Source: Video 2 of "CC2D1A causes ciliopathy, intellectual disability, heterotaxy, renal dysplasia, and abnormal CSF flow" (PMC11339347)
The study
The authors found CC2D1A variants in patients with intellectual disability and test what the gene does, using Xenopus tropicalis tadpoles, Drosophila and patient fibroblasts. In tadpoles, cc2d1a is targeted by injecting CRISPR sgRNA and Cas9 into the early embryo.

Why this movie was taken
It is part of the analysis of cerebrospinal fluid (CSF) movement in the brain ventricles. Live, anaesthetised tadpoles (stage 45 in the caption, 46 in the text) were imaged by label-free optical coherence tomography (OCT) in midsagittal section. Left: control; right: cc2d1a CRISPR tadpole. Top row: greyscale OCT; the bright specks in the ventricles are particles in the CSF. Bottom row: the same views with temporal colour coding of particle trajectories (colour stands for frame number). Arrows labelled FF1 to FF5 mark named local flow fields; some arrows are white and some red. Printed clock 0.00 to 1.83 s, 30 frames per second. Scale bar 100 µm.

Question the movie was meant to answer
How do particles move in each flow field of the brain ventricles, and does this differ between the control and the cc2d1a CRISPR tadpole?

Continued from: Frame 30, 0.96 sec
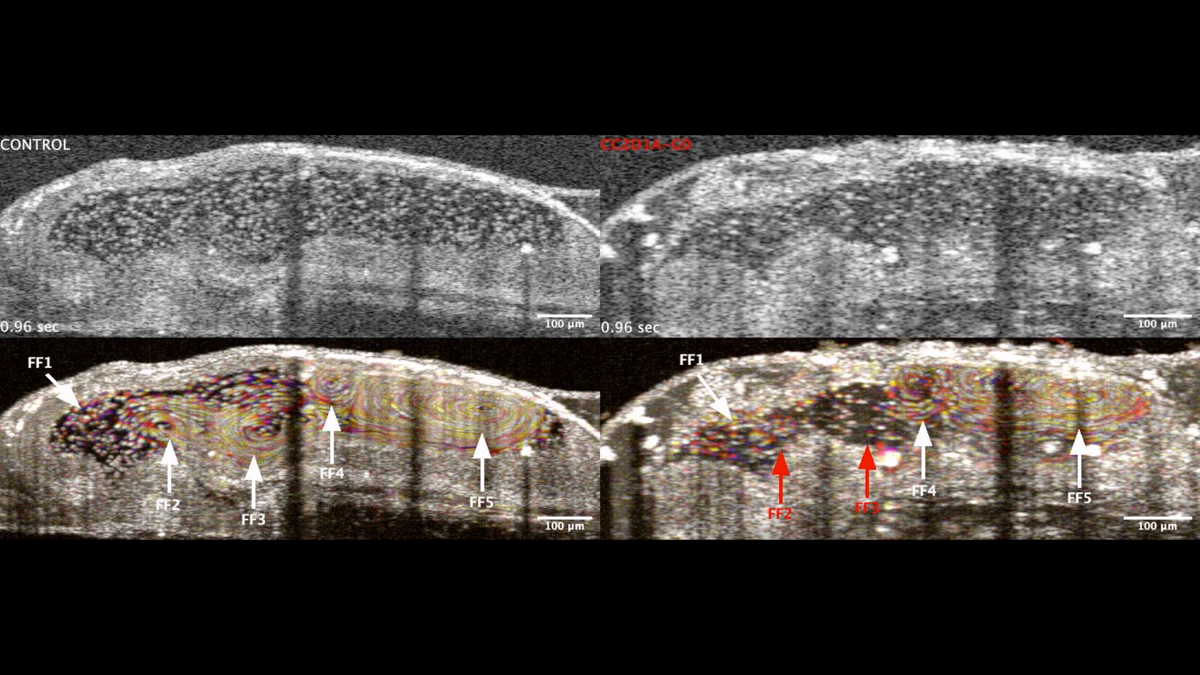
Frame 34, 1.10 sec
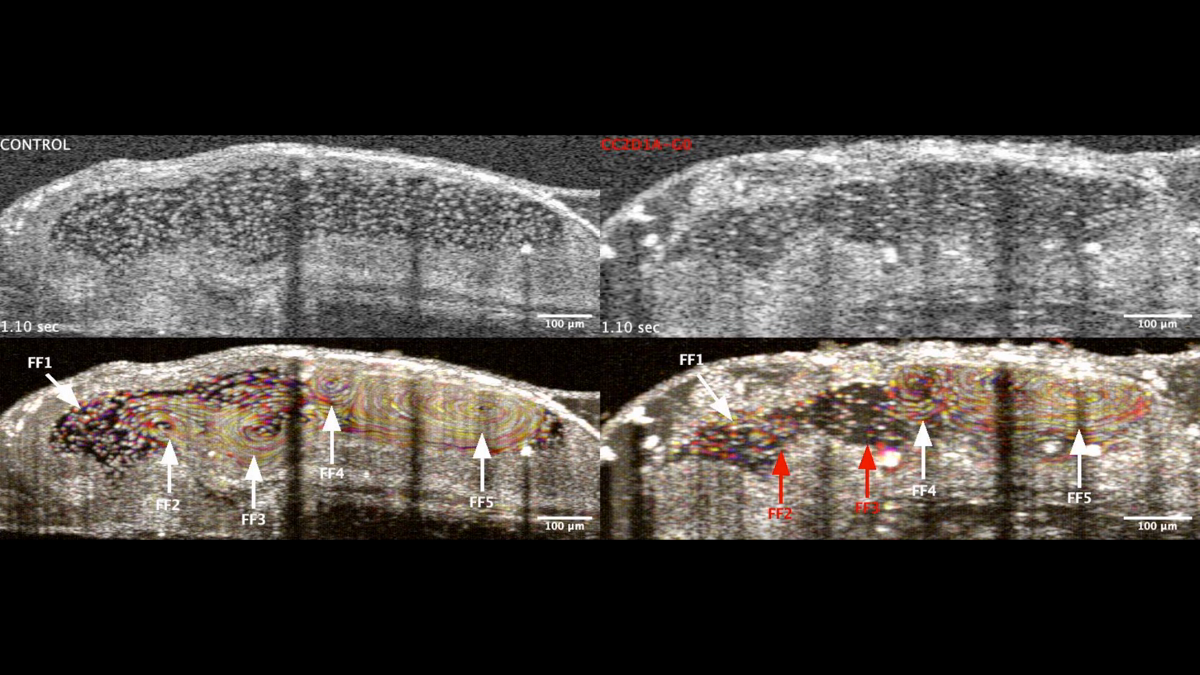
CSF flow shows no change over this 0.14 s, and more than a second of recording has now passed without a pulse. Control FF5 has stayed between about 285 and 320 µm per second from one interval to the next, and the walls have not moved. A heart-driven flow should rise and fall with each beat, so this steadiness favours local ciliary drive.

The hindbrain flow also points to the roof as a driver. CSF at control FF5 moves fastest close under the roof, roughly 500 to 700 µm per second headward, about twice its speed lower down, and the CRISPR tadpole shows the same pattern. FF4 also sits high under the roof. At this stage the hindbrain roof carries the choroid plexus, whose cells bear many cilia (PMC3848805). The CRISPR tadpole may therefore have kept the hindbrain roof population and lost drive from cells at FF2 and FF3. This remains a guess, since fast flow near a wall does not show the cells that drive it.

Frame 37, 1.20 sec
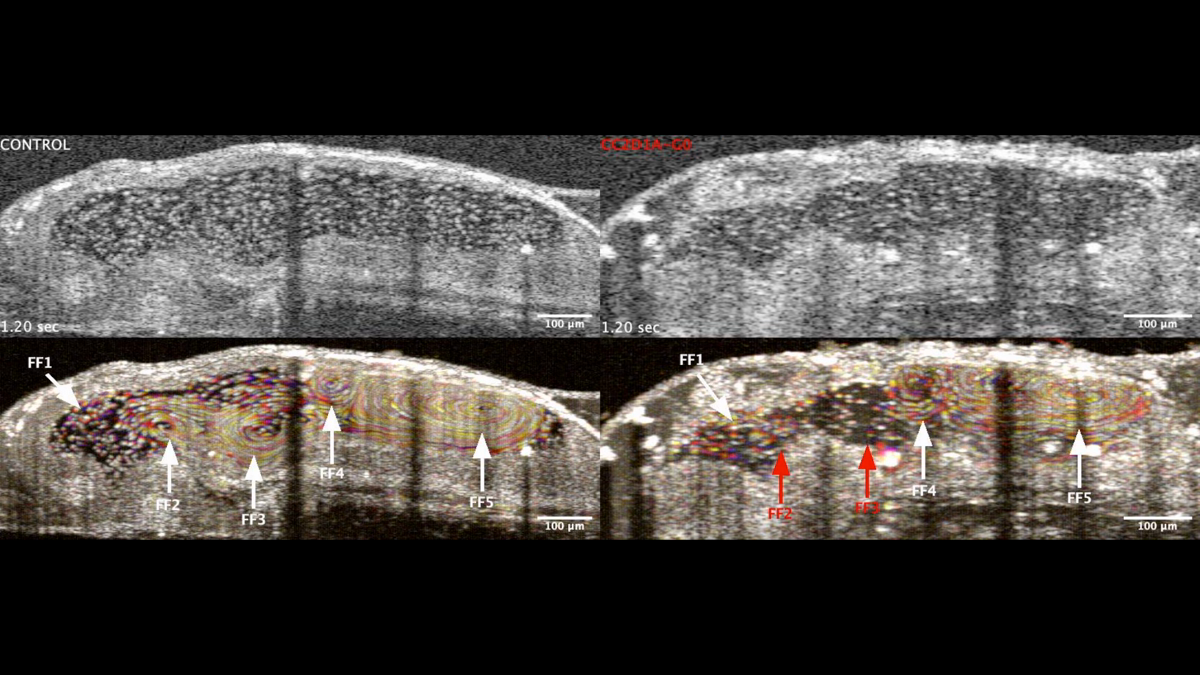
CSF drive is unchanged: control FF5 moves at about 305 µm per second and FF2 at about 50, and the CRISPR hindbrain at about 270.

Earlier work assigns FF1 to the telencephalon, FF2 to the diencephalon and FF3 to the midbrain (PMC6470164). In the control, neighbouring FF1 and FF2 turn in opposite senses: FF1 creeps headward along the floor and back beneath the roof at about 10 µm per second, while FF2 runs headward under the roof at about 50. In the CRISPR tadpole the forebrain end is not weaker than this. Its single slow eddy moves at 15 to 30 µm per second and reaches into FF2 territory. The true still zone is FF3. The loss therefore centres on the diencephalon and midbrain, and exchange between forebrain and hindbrain fluid would probably be slower, since no stream was found crossing FF3. That exchange is not measured here.

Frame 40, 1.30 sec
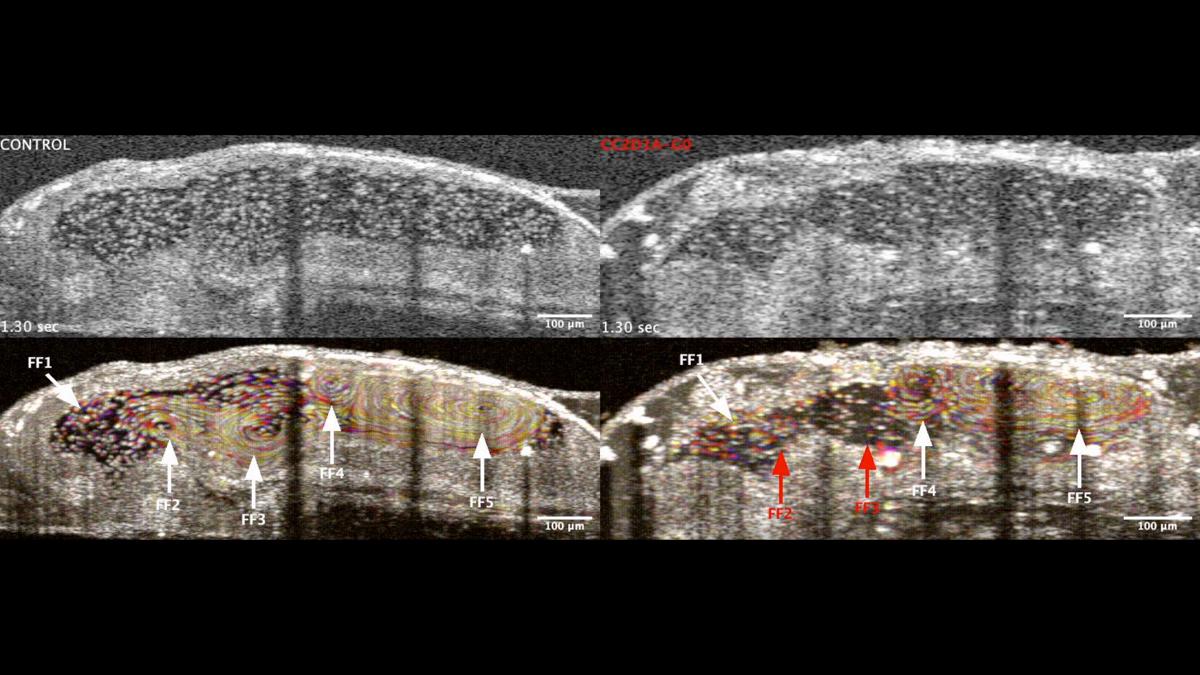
CSF flow is steady over this tenth of a second, with control FF5 at about 300 µm per second and the CRISPR hindbrain at about 295.

The junction between midbrain and hindbrain shows how local the remaining CRISPR drive is. The lower limb of its FF4 vortex pushes CSF headward toward FF3 at about 45 µm per second, but within roughly 70 µm this drift fades and the FF3 particles stand still. FF4 therefore does not set FF3 turning, as expected if each field needs its own ciliated cells nearby.

In the control a dark shadow hides this same junction, but the flow on both sides agrees. CSF runs tailward along the floor out of FF3 at about 125 µm per second and continues tailward along the hindbrain floor, while above it runs headward from FF4 toward the midbrain. The control thus probably exchanges fluid in both directions here. In the CRISPR tadpole the floor half of that exchange is missing at FF3.

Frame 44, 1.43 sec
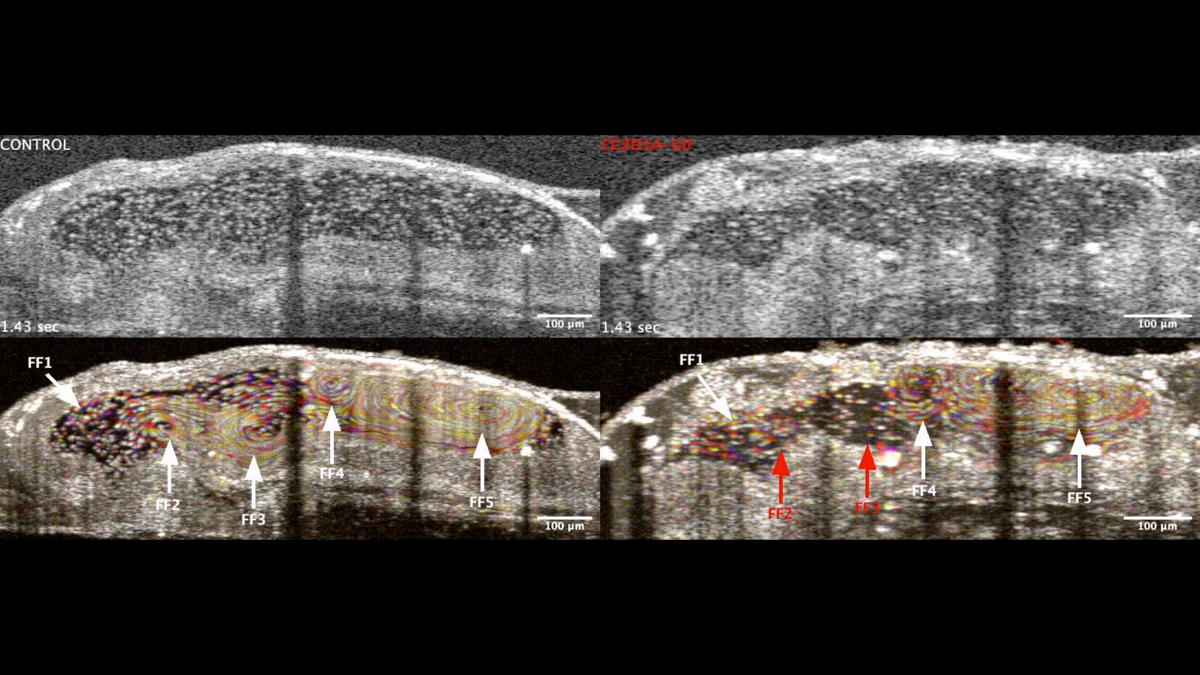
CSF flow shows no change over this 0.13 s: control FF5 moves at about 280 µm per second and the CRISPR hindbrain at about 265. Deeper tissue spots in the CRISPR brain fade and return in place, so blinking alone is not flow.

The flow settles what lies between CRISPR FF4 and FF5. The nested arcs just behind FF4 are the front end of the FF5 circulation: CSF arrives headward along the roof, sinks, and turns back tailward below, continuing past the deep shadow into the rest of FF5. FF4 turns the opposite way, so both sink together where they meet, like two meshed gears. The control hindbrain is arranged in the same way, with FF5 descending just behind FF4. The surviving CRISPR drive thus extends over most of the hindbrain ventricle, and its two vortices keep their normal opposite polarity. This suggests that the cilia there are still correctly oriented.

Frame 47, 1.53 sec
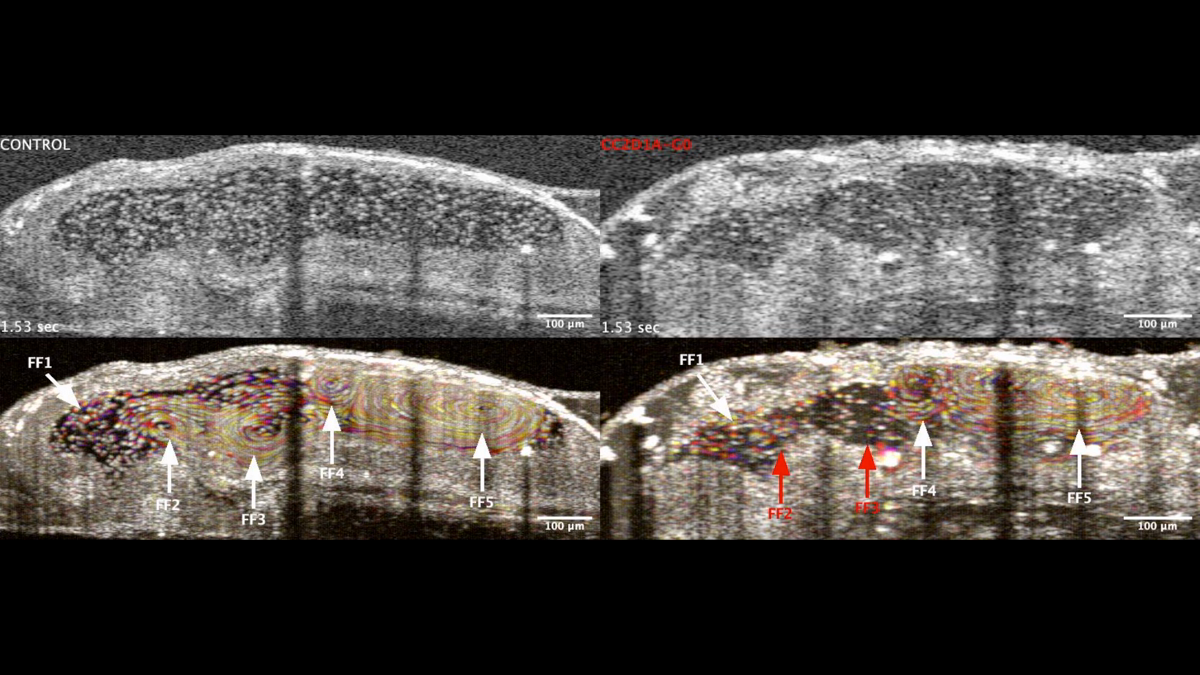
CSF flow is steady over this tenth of a second, at about 285 µm per second in both hindbrain ventricles. The drawn-out look of specks in the CRISPR hindbrain is shared by the solid tissue below, so it is not a surge.

Measured speed now shows what a closed loop means. The outermost control FF5 loops are roughly 800 µm around. At 200 to 300 µm per second below and faster under the roof, a particle would need a few seconds for a full circuit, longer than this clip, though the small inner loops could be completed. Each outer trail is therefore probably built by many particles sharing a path, which works only because ciliary drive keeps one direction along the whole circuit. The loops at CRISPR FF4 likewise show direction but not speed. Its lower limb moves at about half the control speed, so a normal-looking loop can hide slower flow.

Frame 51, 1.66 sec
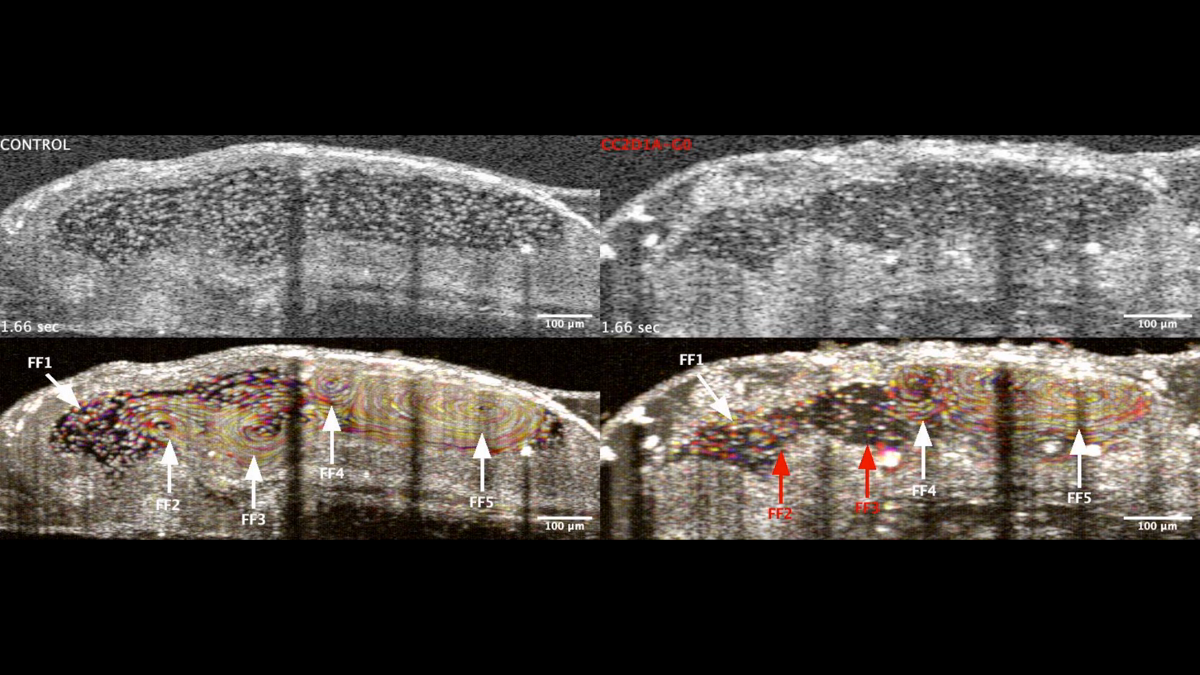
CSF flow shows no change over this 0.13 s, with control FF5 at about 280 µm per second and the CRISPR hindbrain at about 295. The heads stay fixed to within about half a micrometre, so no twitch or pulse contributes. The bright body in the floor behind CRISPR FF3 is now about 13 µm below its starting place. At roughly 8 µm per second it moves far too fast for a crawling cell, so something is probably carrying it, for example blood in a small vessel or settling in a fluid pocket.

Along the CRISPR skin above the hindbrain, the map shows a thin fringe in a single time tint. Since the head does not shift, debris drifting past outside is the likelier source. The similar tint at the rear of FF5 cannot be put down to head movement either: CSF there rises toward the roof at over 200 µm per second as FF5 turns. The regional contrast thus reflects local differences in CSF drive, probably ciliary.

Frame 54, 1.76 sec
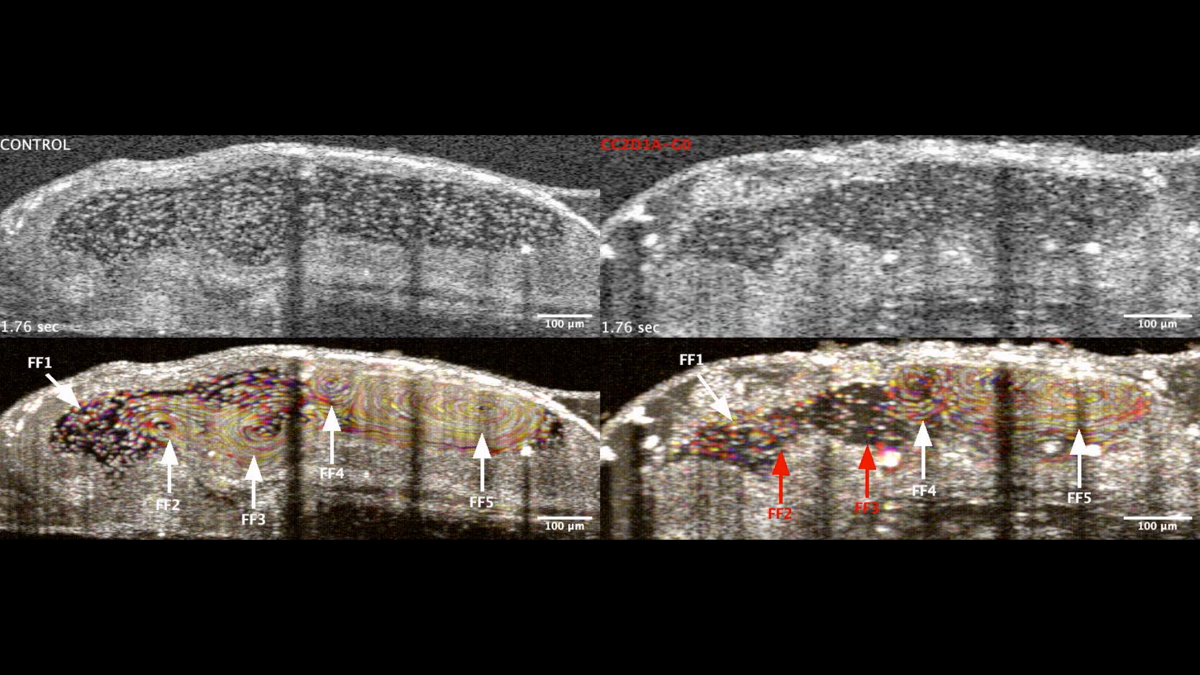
CSF flow continues unchanged over this tenth of a second: control FF5 moves at about 320 µm per second and FF3 at about 135, and the CRISPR hindbrain at about 275, while CRISPR FF3 stays still.

Poorly stirred fluid is also part of a healthy brain. Besides slow FF1, a small pocket at the rear tip of the control hindbrain ventricle holds particles that keep much the same places for half a second, right beside the FF5 loops. Viscous fluid in a narrow end is held back by the nearby walls, and cilia there may be sparse or oriented differently. Near-stillness alone is therefore not abnormal; its location is what matters. CRISPR FF3 lies in a broad mid-ventricular space where control CSF rotates strongly. Confinement explains its stillness less well than weak local drive, although the cilia themselves remain unseen.

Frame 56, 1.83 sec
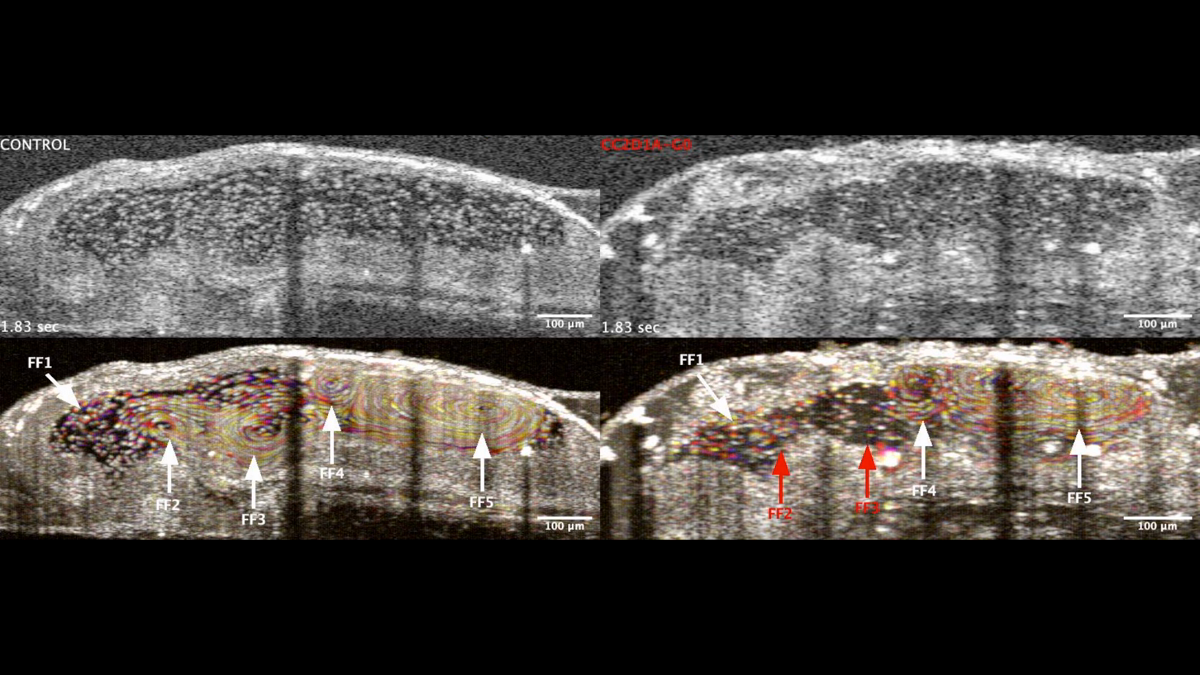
CSF is still circulating steadily as the clip ends, at about 315 µm per second at control FF5 and 325 in the CRISPR hindbrain, through brains that have not moved.

Over 1.83 s no twitch or wall pulse accounts for the flow. Control CSF turns in five fields: slowly at FF1, faster at FF2 and FF3, with opposite-turning FF4 and FF5 in the hindbrain. The CRISPR tadpole keeps FF5 at a comparable speed and FF4 at about half speed. Its forward cavity holds one slow eddy turning like FF1, the counter-rotating FF2 is gone, and FF3 is almost still. Disrupting cc2d1a probably weakened ciliary drive in the diencephalon and midbrain while sparing the hindbrain. Earlier work found a similar pattern after crb2 CRISPR, with FF1 to FF3 impaired, a narrowed aqueduct and FF4 and FF5 unchanged (PMC6470164). Missing, immotile or misaligned cilia, or altered ventricle shape, would look alike here. Imaging the cilia directly in more animals would separate these.

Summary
Ependymal cells lining the tadpole brain ventricles carry motile cilia. In earlier *Xenopus* work, removing the heart left CSF flow unchanged, while paralysing cilia stopped it (PMC7731788). Viscosity stops such flow almost at once when the force stops, so each vortex needs continuous nearby drive, probably ciliary here, although no cilia are resolved.

From 0.00 to 1.83 s both brains held still and circulation stayed steady, with no surge, reversal or pulse. Control FF5 stayed at about 285 to 320 µm per second in its lower half. The one local movement was in the CRISPR floor just behind FF3, where a bright body sank about 14 µm, probably carried by blood or settling.

Control CSF creeps at FF1 (about 10 µm per second), turns the other way at FF2 (about 50), and runs tailward along the FF3 floor (about 130). FF4 (about 100 along its lower limb) and FF5 turn in opposite senses, FF5 being fastest under the roof. CRISPR FF5 keeps direction and comparable speed (about 290), and FF4 keeps direction at about half the speed. Its forward cavity holds one slow eddy turning like FF1, without the opposite FF2 vortex, and its FF3 particles drift no more than about 2 µm per second.

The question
Particles circulate in all five control fields, slowest at FF1 and fastest at FF5. In the CRISPR tadpole, FF1-type rotation, FF4 and FF5 persist, the FF2 vortex is absent and FF3 is nearly still. The flow therefore differs regionally.

The movie answers this well for these two animals. The trajectory maps show the pattern from 0.00 s, and the greyscale frames give direction and relative speed. Absolute speeds depend on the printed clock and are several times the published medians (PMC7731788). Sideways flow is not excluded, and one animal of each kind cannot establish a general effect or its cause.

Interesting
1. The CRISPR ventricle is only about 45 µm deep between FF2 and FF3, against about 120 µm in the control, with floor tissue bulging upward (0.43, 1.43 s). Losing crb2 or the motility gene c21orf59 also narrowed the aqueduct and impaired the forward fields (PMC6470164), so narrow shape and weak drive may share a cause. Confidence is moderate, since an off-midline section could look similar. Test: three-dimensional OCT, with ependymal cilia labelled and filmed at high speed.

2. The CRISPR forward cavity turns as one eddy, with FF1-like rotation reaching into FF2 territory at 15 to 30 µm per second. FF2 cells, perhaps those at the ciliated zona limitans intrathalamica (PMC3848805), may normally confine FF1. Confidence is moderate for the rotation, low for the cause. Test: disrupt motile cilia only in the diencephalon and see whether FF1 expands.

3. CSF barely moves in a pocket at the control hindbrain's rear tip and only creeps at FF1. Healthy brains may thus contain poorly stirred niches where secreted signals linger. Confidence is moderate for weak in-plane flow, low for function. Test: map cilia there and measure how fast a photoactivated dye clears, compared with FF3.

